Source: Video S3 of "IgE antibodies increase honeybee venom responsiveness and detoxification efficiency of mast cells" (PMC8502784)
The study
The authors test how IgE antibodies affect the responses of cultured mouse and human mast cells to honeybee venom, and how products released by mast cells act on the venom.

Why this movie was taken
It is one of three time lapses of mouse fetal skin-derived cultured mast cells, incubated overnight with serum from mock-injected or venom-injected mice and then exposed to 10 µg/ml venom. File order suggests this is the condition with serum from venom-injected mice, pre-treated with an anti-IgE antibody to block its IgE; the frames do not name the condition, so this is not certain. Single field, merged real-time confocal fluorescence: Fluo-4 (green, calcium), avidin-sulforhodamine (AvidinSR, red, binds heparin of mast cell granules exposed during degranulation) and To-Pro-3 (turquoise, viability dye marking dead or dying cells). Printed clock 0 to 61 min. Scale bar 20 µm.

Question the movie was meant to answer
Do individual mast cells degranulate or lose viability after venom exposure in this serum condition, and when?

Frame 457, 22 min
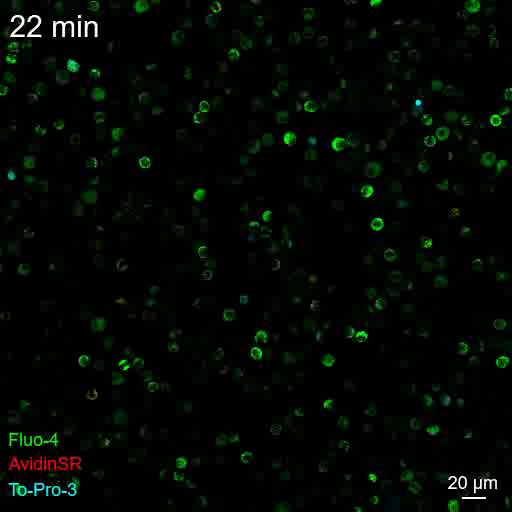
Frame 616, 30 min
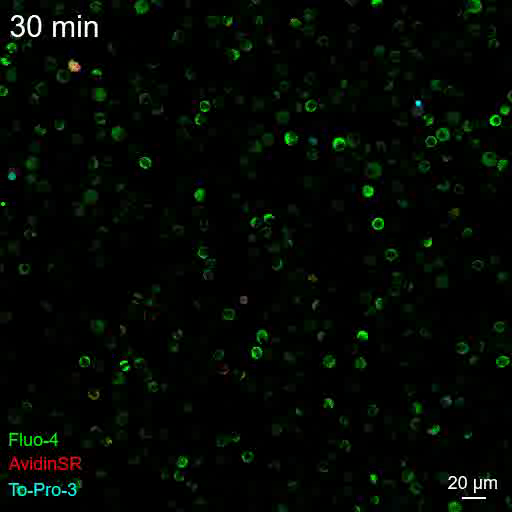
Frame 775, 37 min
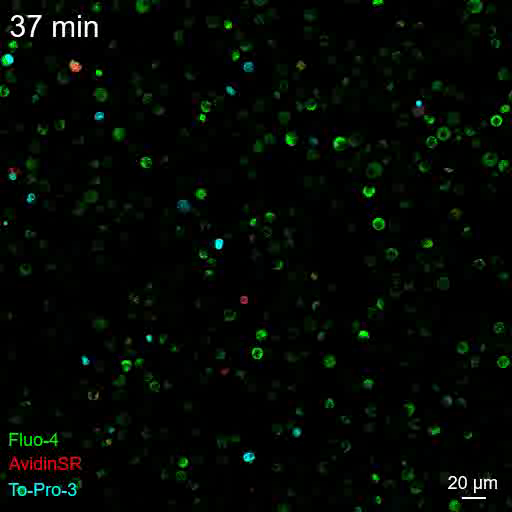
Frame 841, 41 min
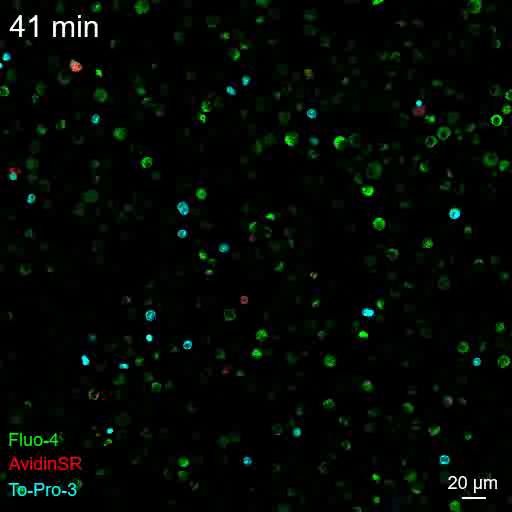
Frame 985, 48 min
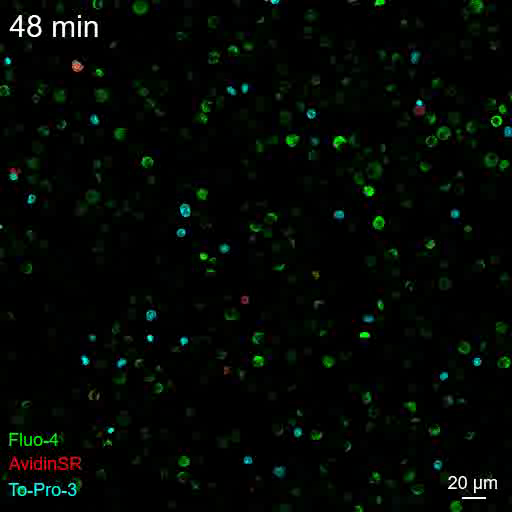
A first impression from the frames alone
Delayed burst of lysis crosses the field, then almost stops. After about 30 quiet minutes, some 27 mast cells take up To-Pro-3 between about 34 and 43 min. The first are on the left and centre, and those on the right follow minutes later. Recruitment then nearly ends, although most visible cells still hold Fluo-4. Late venom arrival or mixing, a dose gradient, or depletion or neutralisation of venom could each explain the sweep and the stop. The companion movie with low degranulation lacked such a burst.

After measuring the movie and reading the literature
Late burst of mast cell death after venom
In one movie, 25 of about 390 mast cells died between 33 and 43 minutes after bee venom was added, with those on the left tending to go first, and then almost none did; the paper's own figure already shows the late jump, and slow, uneven arrival of the venom is a likely but untested reason.

What cannot be tested comes first. Nothing in these files traces the venom, there is one field per condition, and the one internal substitute, calcium dye in surviving cells, showed no left-to-right timing. The cause of the burst is therefore inference.

What is seen: in one well of mast cells, 25 of 391 cells became durably To-Pro-3 positive between 33.5 and 43.2 min, after 5 in the first half hour, and none durably later. No uniform simulation of 1,000 packed more than 15 into ten minutes. Five tracker settings gave 23-24 in the burst. Each cell lights up abruptly and its neighbours do not change, so focus drift does not explain it.

The sweep is a tendency. Onset rises with x (rho 0.57), thirds at 36.4, 37.7 and 41.0 min, but position explains only a third of the variance, and the direction-free p ranges from 0.005 to 0.055 with detection settings.

The brief's condition does not hold. Dead nuclei match the top row of Figure 2A, PBS serum with isotype control, which the legend calls Video S1. That row has few dead cells at 30 min, many at 45 and the same at 60. Burst and stop are thus in the published figure, although the passages read discuss granule exposure and call the dose sub-cytotoxic (Figure S1A).

Why late? Venom was pipetted as 10 µl onto 190 µl with no mixing mentioned. Fibroblasts given venom with unstimulated-cell supernatant died from 0.4 min in one movie and from about 28 min in another, and killing is steep between 10 and 20 µg/ml (Figure S4B). Slow, uneven arrival that tips a sensitive minority is my choice, at 0.55. Against it: no survivor front, no directional order in the three testable fibroblast movies, and granule exposure by about 10 min in a sister well. The fibroblast lags are also uncertain, because the plotted curves start about 10 min earlier than the movie clocks. Slow intrinsic damage is the main rival, at 0.3: mixed mast cells signal to venom within a minute (Figure 1C), so contact may long precede death.

The anti-IgE mast cell movie has 3 spots in an hour and the venom-serum movie stops at 13 min. Protection by serum cannot be told from pipetting. A tracer with the venom and several fields per well would decide.

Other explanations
1. Intrinsic slow lysis (gradual membrane damage or failed repair, with unequal sensitivity): about 0.3. For: mixed PBS-serum mast cells signal within 1 min of venom (Figure 1C), so contact can precede death by long; only 25 of 391 cells die; no survivor front. Against: does not predict the x bias; sm5, same dose, has 3 spots.
2. Depletion or neutralisation of venom as reason for the stop: about 0.07. For: activated supernatant detoxifies venom in the paper. Against: avidin signal in this well stays near zero (Figure 2C) and unstimulated supernatant did not protect (Figure 4D-G). Bulk PBS-serum cells do release some enzyme (Figure 1A, about 18%), so not excluded.
3. Serum from venom-injected mice protects, through antibodies other than IgE: about 0.05. For: many deaths with PBS serum, few in the two venom-serum rows of Figure 2A. Against: one field per condition; viability was not shown per serum.
4. Focus drift, splice or codec artefact: under 0.03; staggered single-cell onsets argue against it.

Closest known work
Nearest is the source, PMC8502784 (opened): Figure 2A shows the same field with the same late jump and plateau; Figures 4E and 6B plot delayed fibroblast killing. Left as new: only the count and timing (25 of 391 cells, 33.5-43.2 min) and a moderate left-to-right bias in one field.
PMC5571175 (opened, passages): real-time melittin action on red cells, shape and density change before leakage at high dose; same notion of a lag before leakage, but other cells, pure toxin and no field-wide order.
PMC6024578 and PMC7914786 (not opened, search openings only): membrane repair and resistance to pore-forming toxins, background for partial killing.
Five searches found no directional burst in venom-treated mast cells.

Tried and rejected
Survivor Fluo-4 as an independent clock: group curves seemed to peak left first, but per-cell timing has no x dependence at three thresholds (fill rho -0.18 to -0.08, peak 0.07 to 0.12), and rise times gave rho x 0.07, though y 0.48, p 0.0005, a different direction that was not reproduced in a check. Ring-to-disc change of survivors: only 4 usable cells and heavy compression. The Mantel test of near neighbours dying together is weak (0.12, p 0.04). Splice, repeat and focus artefacts checked. Spatial order in sm6, sm8, sm10: none; sm8 spots include debris, so its count is not a cell count. Late front versus dose gradient could not be separated.

